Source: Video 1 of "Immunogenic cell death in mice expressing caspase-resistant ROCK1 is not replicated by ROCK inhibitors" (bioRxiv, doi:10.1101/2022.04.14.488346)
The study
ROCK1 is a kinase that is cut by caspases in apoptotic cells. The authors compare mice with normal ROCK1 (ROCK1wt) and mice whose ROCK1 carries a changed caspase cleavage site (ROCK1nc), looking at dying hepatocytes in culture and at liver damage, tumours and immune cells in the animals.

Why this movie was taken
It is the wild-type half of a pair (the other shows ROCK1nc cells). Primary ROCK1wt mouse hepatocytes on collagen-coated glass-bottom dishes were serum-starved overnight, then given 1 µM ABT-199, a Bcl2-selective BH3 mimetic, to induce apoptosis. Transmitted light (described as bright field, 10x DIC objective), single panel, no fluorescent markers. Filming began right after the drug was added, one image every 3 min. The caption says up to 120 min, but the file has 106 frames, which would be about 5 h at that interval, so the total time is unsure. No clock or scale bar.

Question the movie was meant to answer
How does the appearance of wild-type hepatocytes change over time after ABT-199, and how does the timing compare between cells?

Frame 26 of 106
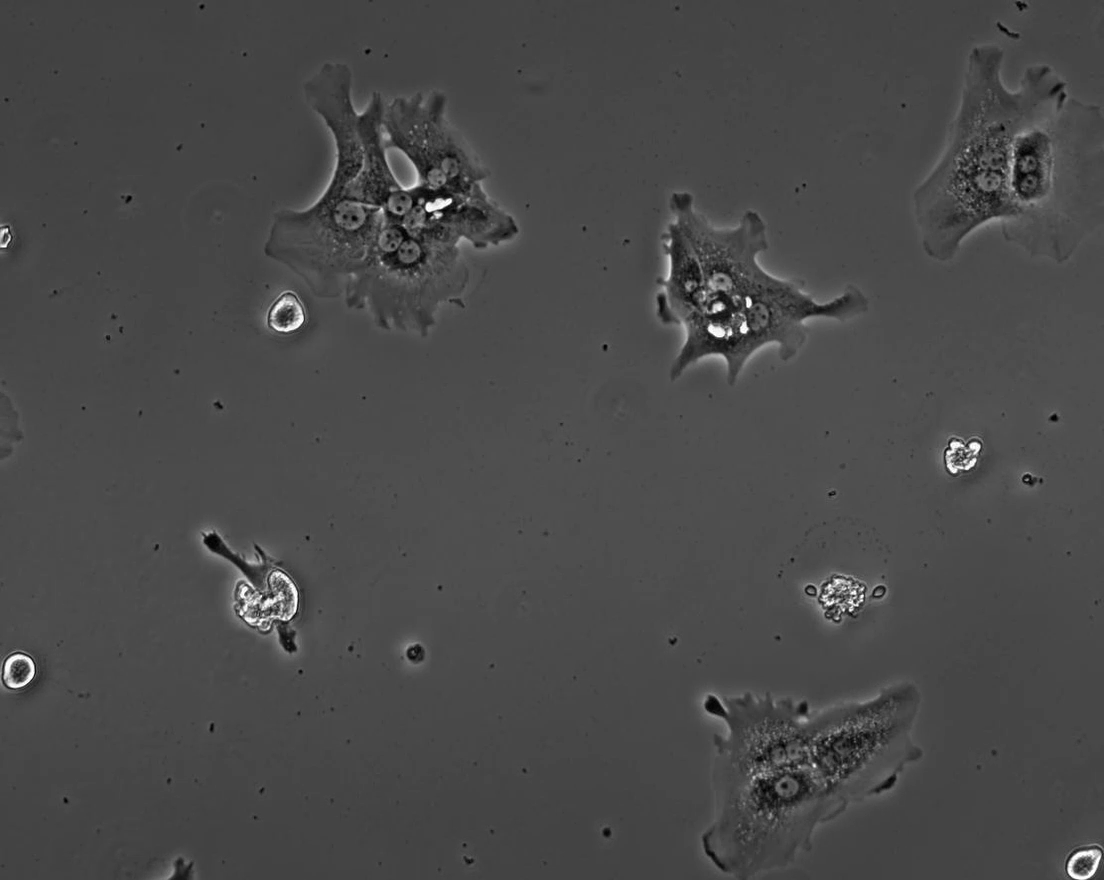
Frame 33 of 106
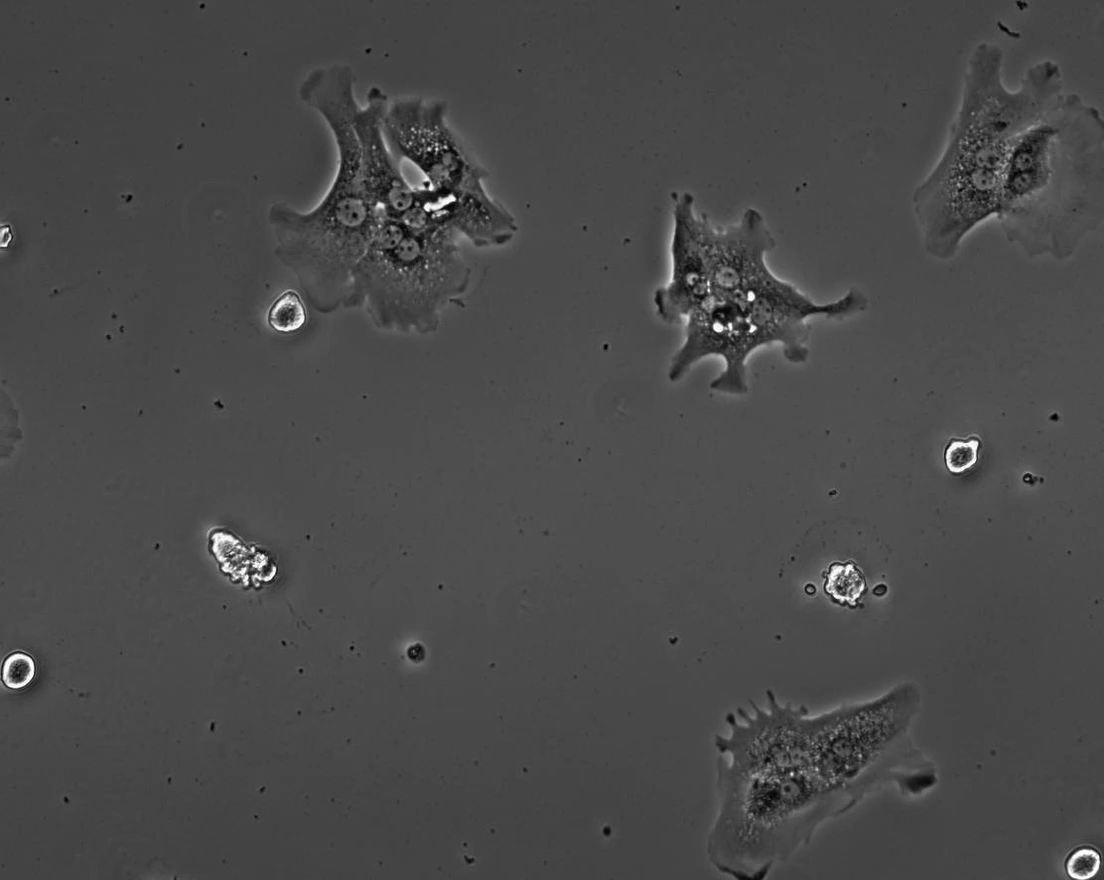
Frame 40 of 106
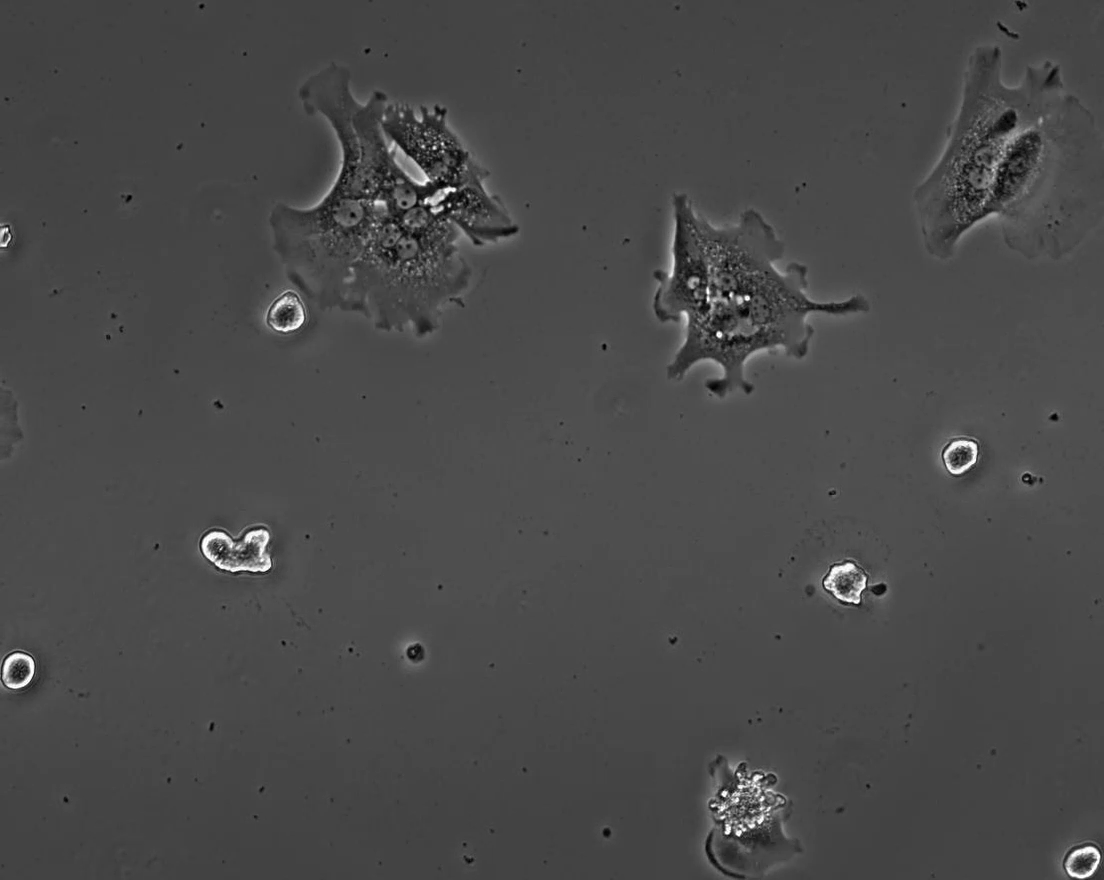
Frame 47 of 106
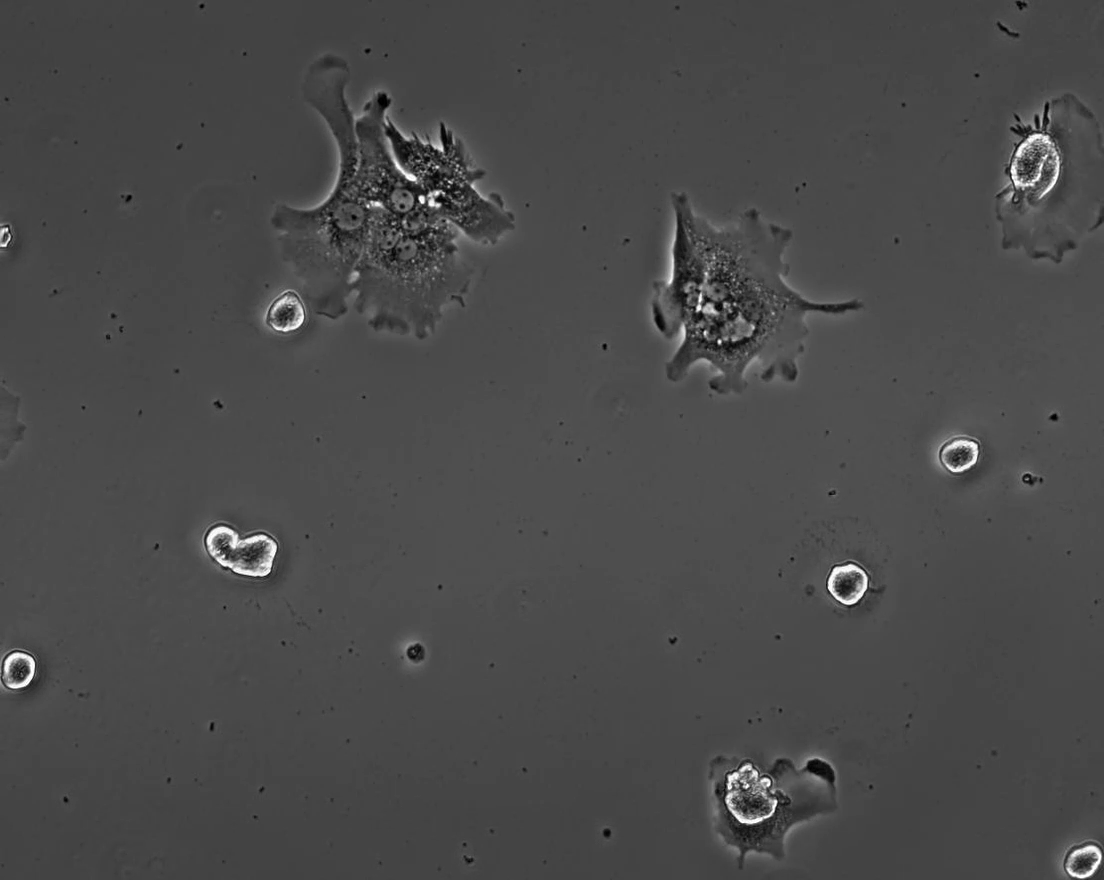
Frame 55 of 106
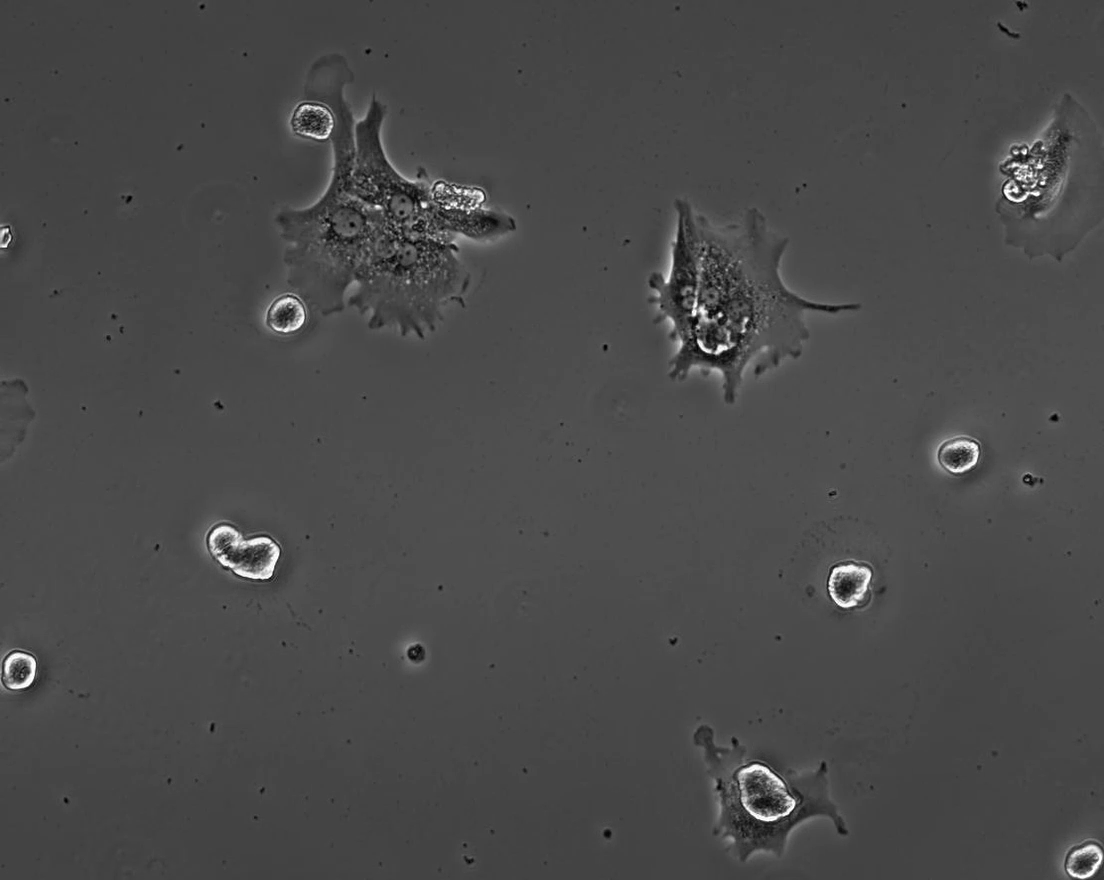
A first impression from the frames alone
Dying cells leave persistent footprints, and one fragment seems to round up by itself. The lone hepatocyte's recoil at frame 24 leaves a dotted arc at its old margin that is still visible late in the movie. The central island leaves dark pieces where its upper anchors were (frames 68-70). From frame 73 a single dark dot sits where the tip of its long right arm had been, and stays to the end. The piece from the tall upper spike is an elongated streak at frame 69, a crescent around frames 82-91 and a compact blob by about frame 97, while some smaller pieces fade. Passive adhesive residue should not change shape this way, so the largest pieces may be sealed cytoplasm that keeps contractile actomyosin for about an hour at the stated interval. In other cells, retracting apoptotic cells are known to leave membrane-bound, actin-containing material. Whether ROCK1 cleavage sets the amount and later contraction of these remnants would be a new readout for this wild-type/nc pair. The notes mention the remnants but not their persistence or reshaping.

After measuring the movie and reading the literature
Scraps left by dying liver cells round up
When dying liver cells pull away they leave small pieces glued to the dish, and about half of the pieces counted became more compact by themselves over the following hours, in cells with the uncuttable mutant ROCK1 as well as in normal ones.

What cannot be settled comes first: no membrane, actin or myosin label and no inhibitor exists here, so whether the scraps are sealed, and what pulls them together, is untested.

A hepatocyte dying by apoptosis pulls in its edges violently, and its most strongly glued points can stay behind. The question was whether these leftovers persist and whether one reshapes on its own.

Both are seen. The lone binucleate cell leaves dots about 13 times denser just inside its old outline than outside it, although dots already lying beneath it cannot be told apart. The central island leaves pieces at its upper and right anchors. The largest can be followed in every frame from 69 to 106, its area falling from 256 to 114 pixels and its axis ratio from 3.5 to 1.6, at any of four thresholds. Midway its head shows a bright-centred ring. Drift is about a pixel.

It is not the only one, but it is not the rule. Axis ratio fell by more than a fifth in 3 of 9 wild-type and 7 of 12 ROCK1nc remnants, against 1 of 39 particles present from the start. The other 11 remnants stayed, faded or, in two cases, lengthened. Two stalked beads brightened and collapsed.

For the spike, the outer tip stays put while the inner end moves outward, pauses, then loses its tail between frames 96 and 97. That clean one-sided shortening holds in 2 of 7 fragments; two others also shift outward and three show no clear direction. Some mutant pieces stay stalked for a while, so their early change may be pulled by the cell.

ROCK1nc cannot be cut by caspases, so cut ROCK1 is not needed for the rounding counted there; uncut ROCK1 and ROCK2 remain.

The best explanation is a scrap of sealed cytoplasm losing adhesion and rounding up. Membrane or cortex tension would suffice; myosin is possible. The first reader's argument that residue could not reshape passively is too strong.

The source paper reports residual fibres and membrane patches in the mutant, and its wild-type panel shows a detached ring that the passages read do not mention. A 2025 paper, opened, describes this as the footprint of death: actin-rich intact remnants rounding into vesicles after BH3 mimetics, with flatter footprints and fewer vesicles in ROCK1nc fibroblasts. That covers the main claim and the proposed readout. What remains is primary hepatocytes and an outward shortening seen in two fragments, from one field per genotype. Published Methods give 3-minute frames for 18 hours, which would make the spike's change about two hours, mostly in the first half hour.

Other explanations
(1) Local actomyosin contraction (first reader's motor): compatible with the early fast shortening, untested; about 0.3 as main driver. (2) Passive relaxation by membrane or cortex tension plus stepwise adhesion loss: explains slow shortening, plateau and sudden tail loss at 96-97, and rounding in ROCK1nc; about 0.55. Residue reshaping does not therefore prove a motor. These two are not separated by any measurement here. (3) Osmotic swelling or lysis: about 0.5 for the two oval beads and fading pieces, low for the spike. (4) Debris, replacement, focus or drift: excluded for the spike, below 0.03. (5) Pull from a thread still tied to the cell: several nc pieces are stalked until about frame 35-45, so part of their early change is not autonomous; nc (731,530) still goes 1.53 -> 1.01 after frame 40. No tie is visible at the WT spike after frame 69. (6) Migration trails: remnants appear at the apoptotic recoil, about 0.05.

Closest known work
PMC12528690 (opened in parts), 'footprint of death', Nat Commun 2025, is nearest. Same: BH3-mimetic apoptosis, F-actin-rich membrane remnants that round into vesicles of about 2 um over tens of minutes, intact by GFP retention, and the same ROCK1nc allele (MEFs: flatter, larger remnants, significantly fewer vesicles). Differs: MEFs and lines, not primary hepatocytes; in the parts read nothing on which end moves or what drives rounding, though it proceeds with jasplakinolide. Left as new: primary hepatocytes, and outward shortening in 2 of 7 fragments. PMC8087448 (opened by passages): ROCK1nc MEFs collapse instead of contracting; no remnant dynamics in the passages read. PMC9740421 (opened by passages): published source. PMC9950420 and PMC11900186 (not opened, listing only): migrasomes of living cells.

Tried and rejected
Rejected: particle swap, drift and focus, threshold effect, a general habit of dark particles (1 of 39), wild-type-only effect (Video 2). Came out against my first wording: rounding of all remnants (10 of 21) and outward shortening as a rule (2 of 7). Not attempted: a wild-type/nc comparison of rate or size, because pixel dimensions differ, there is no scale bar, and there is one field each; 3 of 9 against 7 of 12 is not evidence of a genotype difference. Failures: first debris box missed its particle, one nc track jumped and was redone, first census ran out of memory, rerun in a check. Searches for hepatocyte footprints or autonomous enucleate fragments gave no closer match.

